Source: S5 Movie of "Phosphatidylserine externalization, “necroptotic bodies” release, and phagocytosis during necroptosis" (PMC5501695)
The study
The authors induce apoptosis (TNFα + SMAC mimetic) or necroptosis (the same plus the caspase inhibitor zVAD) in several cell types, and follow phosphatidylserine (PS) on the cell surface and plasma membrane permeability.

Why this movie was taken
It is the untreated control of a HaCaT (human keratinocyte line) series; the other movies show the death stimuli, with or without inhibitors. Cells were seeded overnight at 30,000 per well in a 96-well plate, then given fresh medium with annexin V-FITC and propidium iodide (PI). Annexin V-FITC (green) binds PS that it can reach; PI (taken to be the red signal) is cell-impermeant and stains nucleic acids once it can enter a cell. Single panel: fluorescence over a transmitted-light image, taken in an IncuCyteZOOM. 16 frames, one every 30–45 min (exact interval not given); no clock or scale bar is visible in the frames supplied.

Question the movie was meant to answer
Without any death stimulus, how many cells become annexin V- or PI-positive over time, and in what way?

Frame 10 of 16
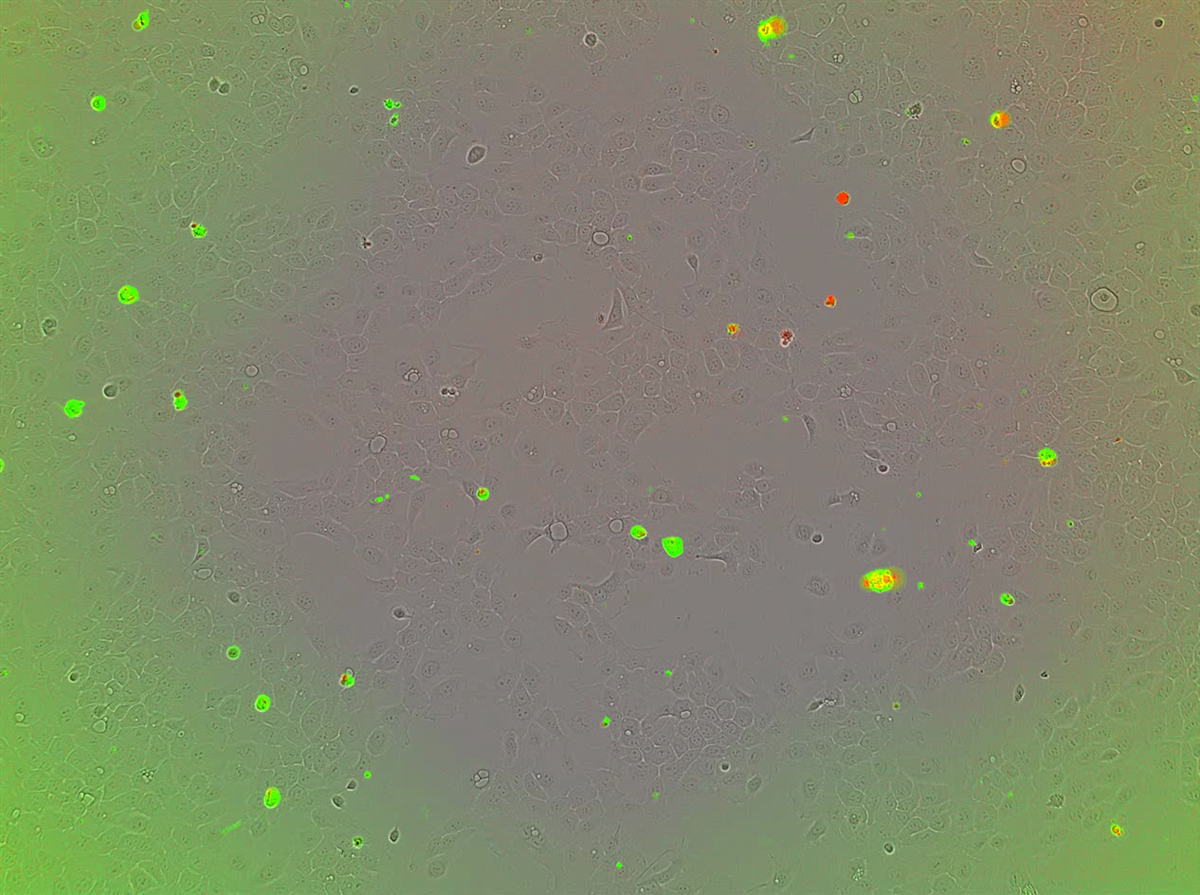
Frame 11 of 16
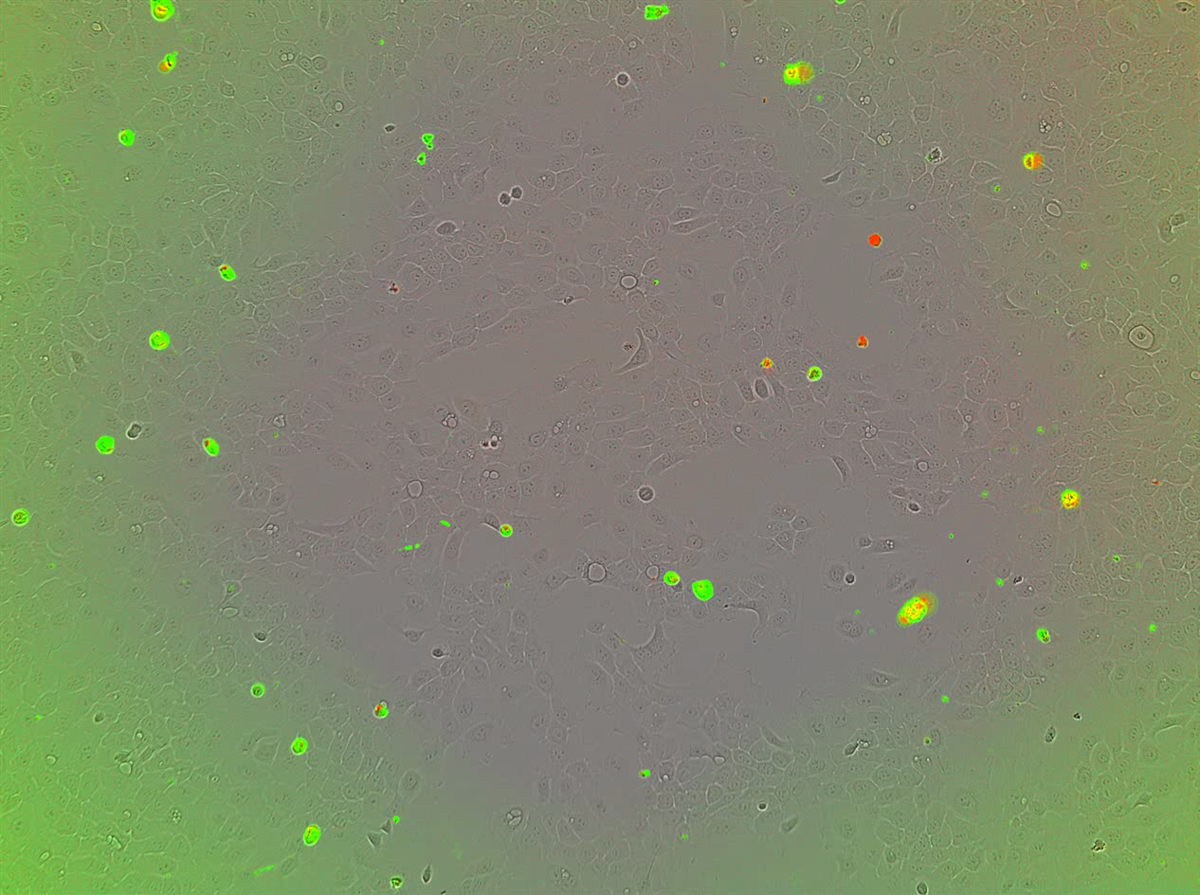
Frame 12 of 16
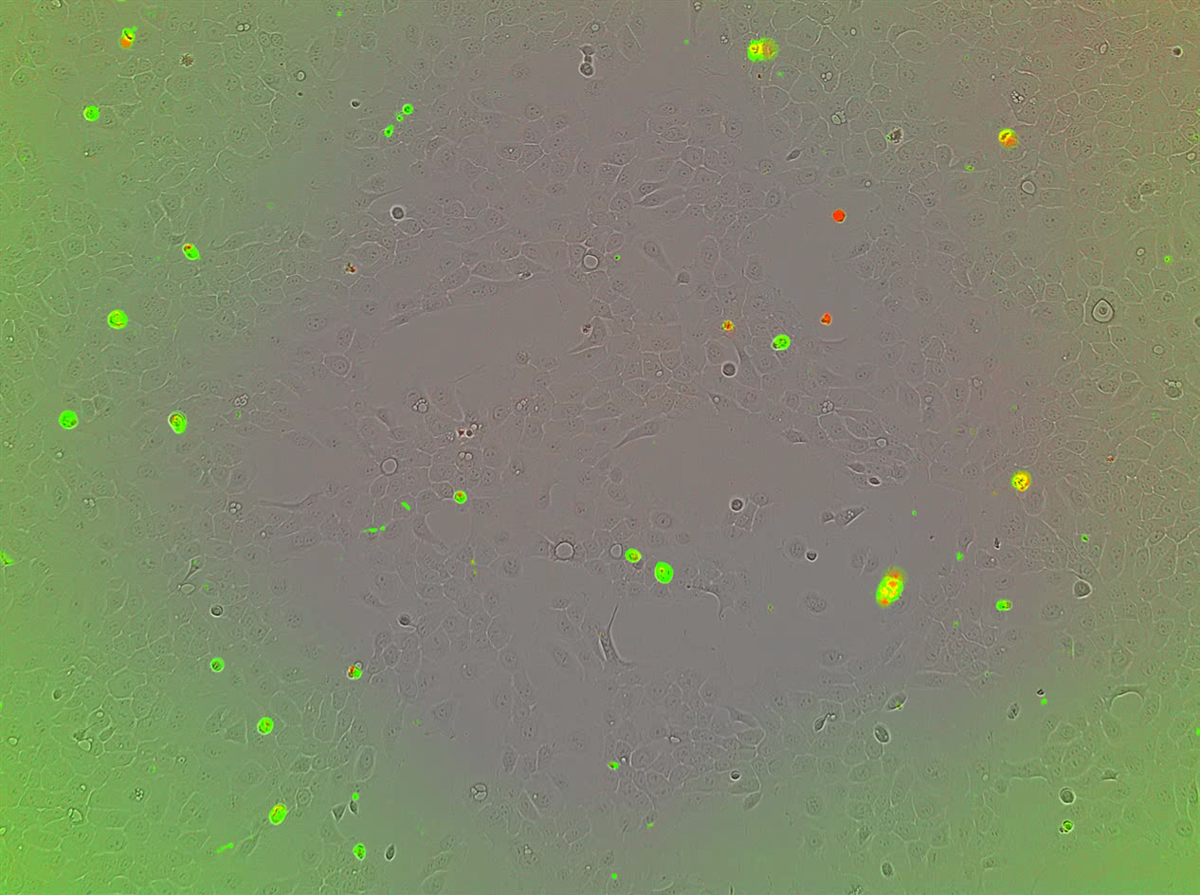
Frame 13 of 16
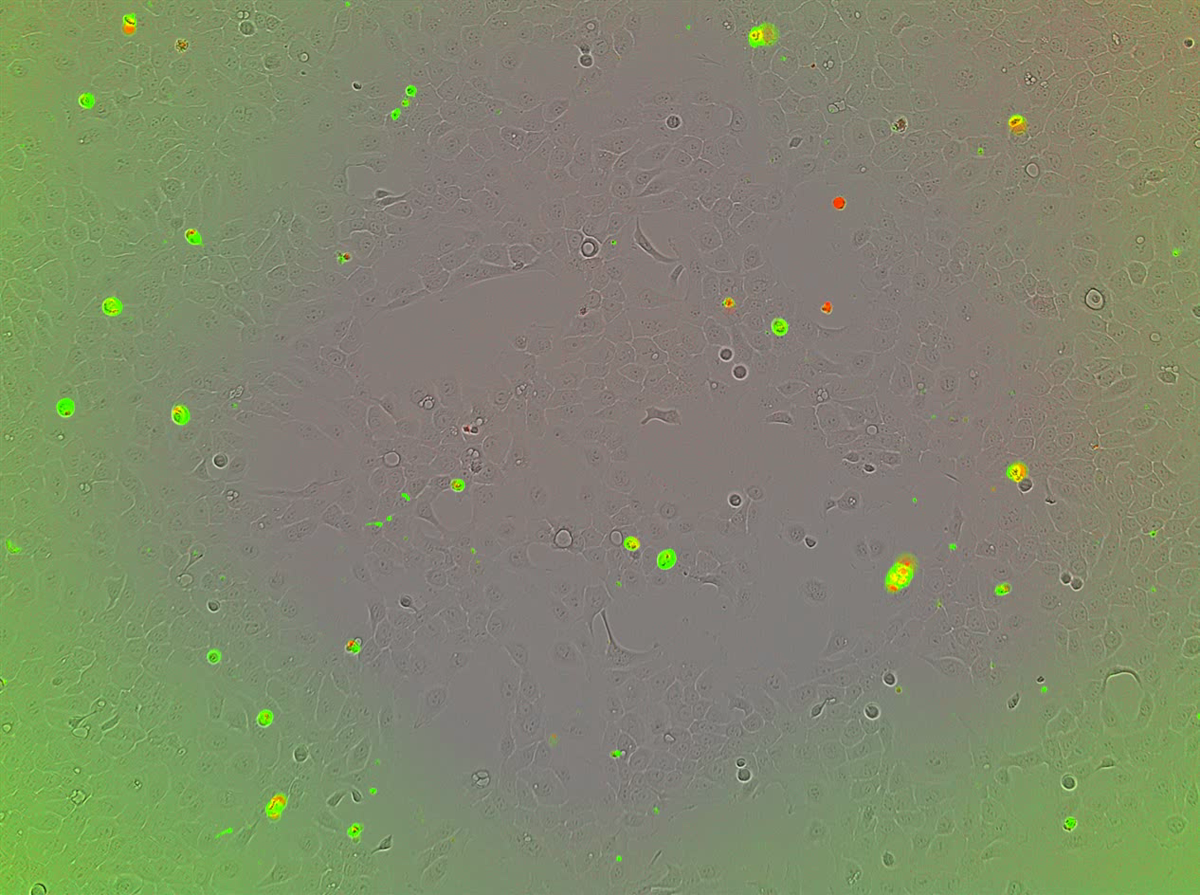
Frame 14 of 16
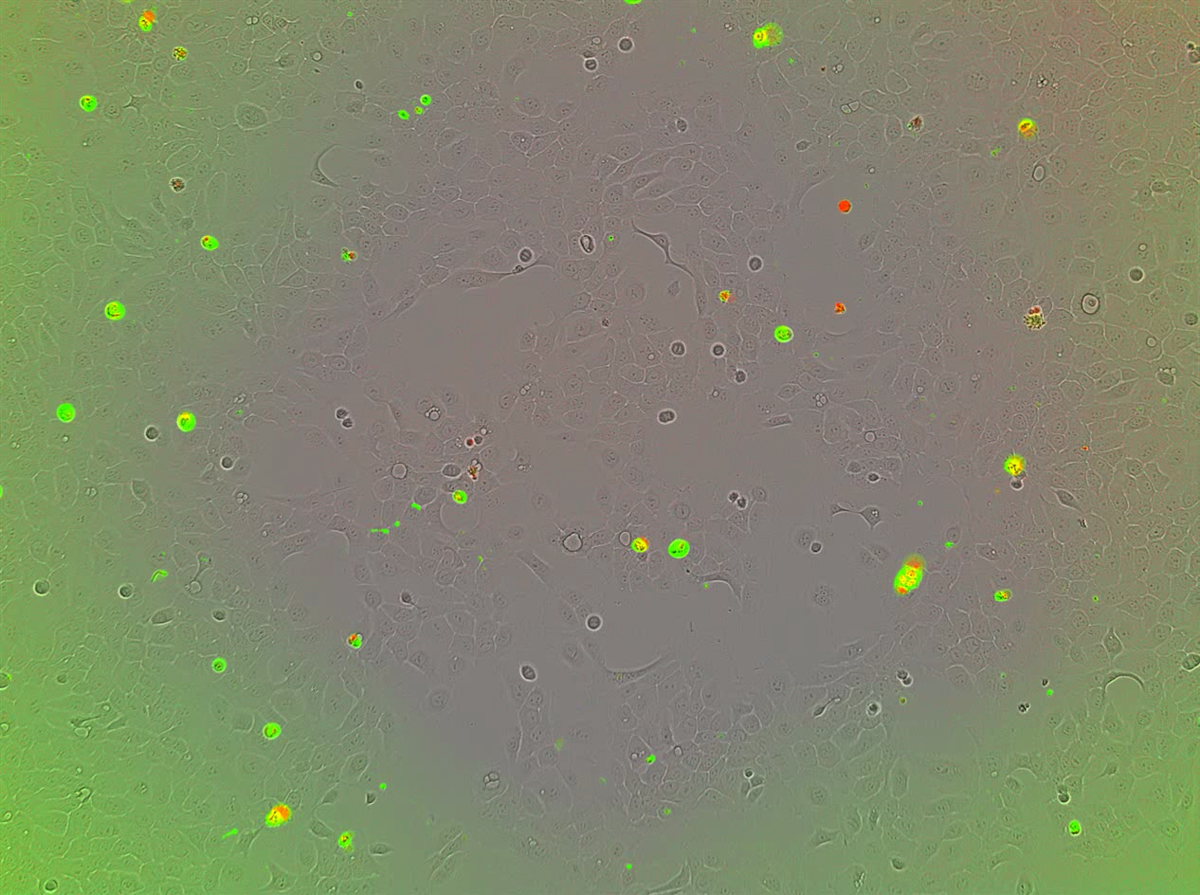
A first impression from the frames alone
Weak red signal precedes clear annexin V in some condensing cells, and in one body strengthens almost without annexin V. Seen: several contracted, granular cells carry a weak red signal before annexin V binds clearly, while living rounded cells do not. Most then bind annexin V strongly without strong PI, but the upper-right body becomes redder over frames 14-16 and stays nearly annexin V-negative. Established: a fully ruptured cell should also admit annexin V to inner-leaflet PS, and some apoptotic channels pass small dyes but not proteins. Inference: a partial, size-selective leak may open before or without strong PS exposure. Autofluorescence of condensed contents, absorption by dense contents or channel bleed-through remain equally possible.

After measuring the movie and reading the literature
Faint red precedes annexin V in few cells
In a small minority of dying human skin cells (3 of 61 in the untreated movie, 21 of 221 in the apoptosis movie) a faint red signal, possibly the DNA dye propidium iodide leaking in, appears at least one frame before the "early" death marker annexin V, which almost never happens in the necroptosis movie (1 of 181).

What speaks against the finding comes first. Textbook apoptosis exposes phosphatidylserine (annexin V) before it admits propidium iodide, and most cells here fit that order or cannot be ordered. With equal thresholds, 3 of 61 cells in the untreated movie turned red first, 6 green first and 52 in the same frame; in the apoptosis movie 21, 33 and 167. Looking back from new annexin V binding, 2 of 18 untreated cells had clear red one frame earlier. The tests that would identify the signal (no PI, raw channels, dextran sizes, caspase or pannexin block) cannot be run from these movies.

Within that minority the observation is real. A cell above the gap rounds and breaks into granules at frame 9, reddens at frames 9-10 (peak red 43, 82; green 7, 13) and is bright with annexin V at frame 11. An upper-left cell repeats this. Two bodies redden over five or six frames with little green; the one the first reader missed is cleaner (red 11 to 106, green at most 7 until the last frame, 16). Two further named cells already had green and do not decide the order. Darkness is not the cause: 18 of 18 smooth rounded living cells measure 0-12 in red. Nor is green spill-over, since green is absent at first.

The form of death seems to matter. Red-first cells are 21 of 221 in TS apoptosis but 1 of 181 in TSZ necroptosis (p=3e-5; strict test 12 of 244 against 0 of 207), though each is one field. Necroptotic cells turn green while still flat. Inhibitor movies are mixed: TSZ+Nec-1s 4 of 28 with clear examples, TSZ+NSA 4 of 29 but none by the strict test, TSZ+gsk872 0 of 63. Since the zVAD-containing movies disagree, nothing can be said about caspases.

Seen, then: faint red before detectable annexin V in some shrinking cells. Inferred: PI entering through a partial opening. Still open: autofluorescence, and red crossing the display floor sooner; in the apoptosis movie early red follows the display's red haze.

The paper does not report it. Fig 1G has annexin V before PI in HaCaT apoptosis, and Fig 3B-D plots partial leakage in apoptotic cells only after annexin V, with PI last. The nearest paper opened, PMC8289853, already shows dyes entering apoptotic cells by selective routes; what remains new is a minority order in one cell line. I score it as a modest new case of a known kind.

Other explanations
1. Unequal detection floor or coarse sampling: both signals begin together and red is sometimes drawn first (about 20%). For: most cells turn in the same frame (main 52 of 61; S6 167 of 221); in S6 detectable red before annexin falls 0.47, 0.33, 0.16 from top to bottom, following the red haze. Against: E stays red-only for f12-15; S8 cells redden in the low-haze area.
2. Autofluorescence of condensed contents (about 20%). For: no movie lacks PI. Against: little green counterpart in A and E, and red keeps rising in E after condensation. Not excluded.
3. Debris of a PI-positive neighbour, attached or engulfed (about 5%): possible for B and E, not for A or the S8 cell, which condense whole.
4. Absorption by dark contents (<5%): 18 of 18 smooth dark cells give 0-12.
5. Green-to-red bleed-through (<3%): green is absent when red starts.
6. Pannexin-1 or GSDME as route: untested. S8 cells redden with zVAD in the medium, a mild argument against strict caspase dependence unless zVAD block is incomplete; S9, which also has zVAD, shows 0 of 63, so zVAD movies disagree.

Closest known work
Nearest opened: PMC8289853. In anti-Fas L929 cells dyes enter by different routes; 7-AAD enters before SYTOX Blue without GSDME; pannexins admit YO-PRO-1 and TO-PRO-3 to early apoptotic cells. Same: dye-selective permeability in apoptosis. Left as new: only a minority order, red before annexin V, in HaCaT.
PMC6288192 (passages): TO-PRO-3 enters early apoptotic cells through caspase-opened PANX1. Different dye, no order against annexin V.
PMC8720079 (passages): SYTOX-negative apoptotic cells take up dextrans by size; PS exposure is called an early subroutine. Same: sublytic leak; differs in order.
PMC7806264 (not opened; abstract): caspase-activated Panx1 passes molecules to about 1 kDa, favouring anions; large cations can permeate.
PMC3171411 (not opened; abstract): perforin flips lipid without PI uptake, the reverse order.
No paper on PI before annexin V in HaCaT turned up in 9 title-and-abstract searches. Dim supravital PI staining of apoptotic cells is recalled, not opened.

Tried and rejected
Rejected: "red always or usually comes first"; that it is general to cells given zVAD (S8 4 of 28, S9 0 of 63). Weak-red counts of a check (S6 2 to 50; S7 0-8) pool debris and are not per cell. In S8 12 weak-red objects at most, and 10 of 13 were not seen to gain annexin V within 3 frames. The first dark-cell control found no objects in main and was rebuilt; outside main that detector includes dying cells, so it is not a living-cell control there. The order test is automatic: close neighbours can merge, and in crowded S6 tracks can swap (stopped at f9 there, f10 in S7). The first reader's "most then bind annexin V without strong PI" was not scored. Checks gave no usable output.

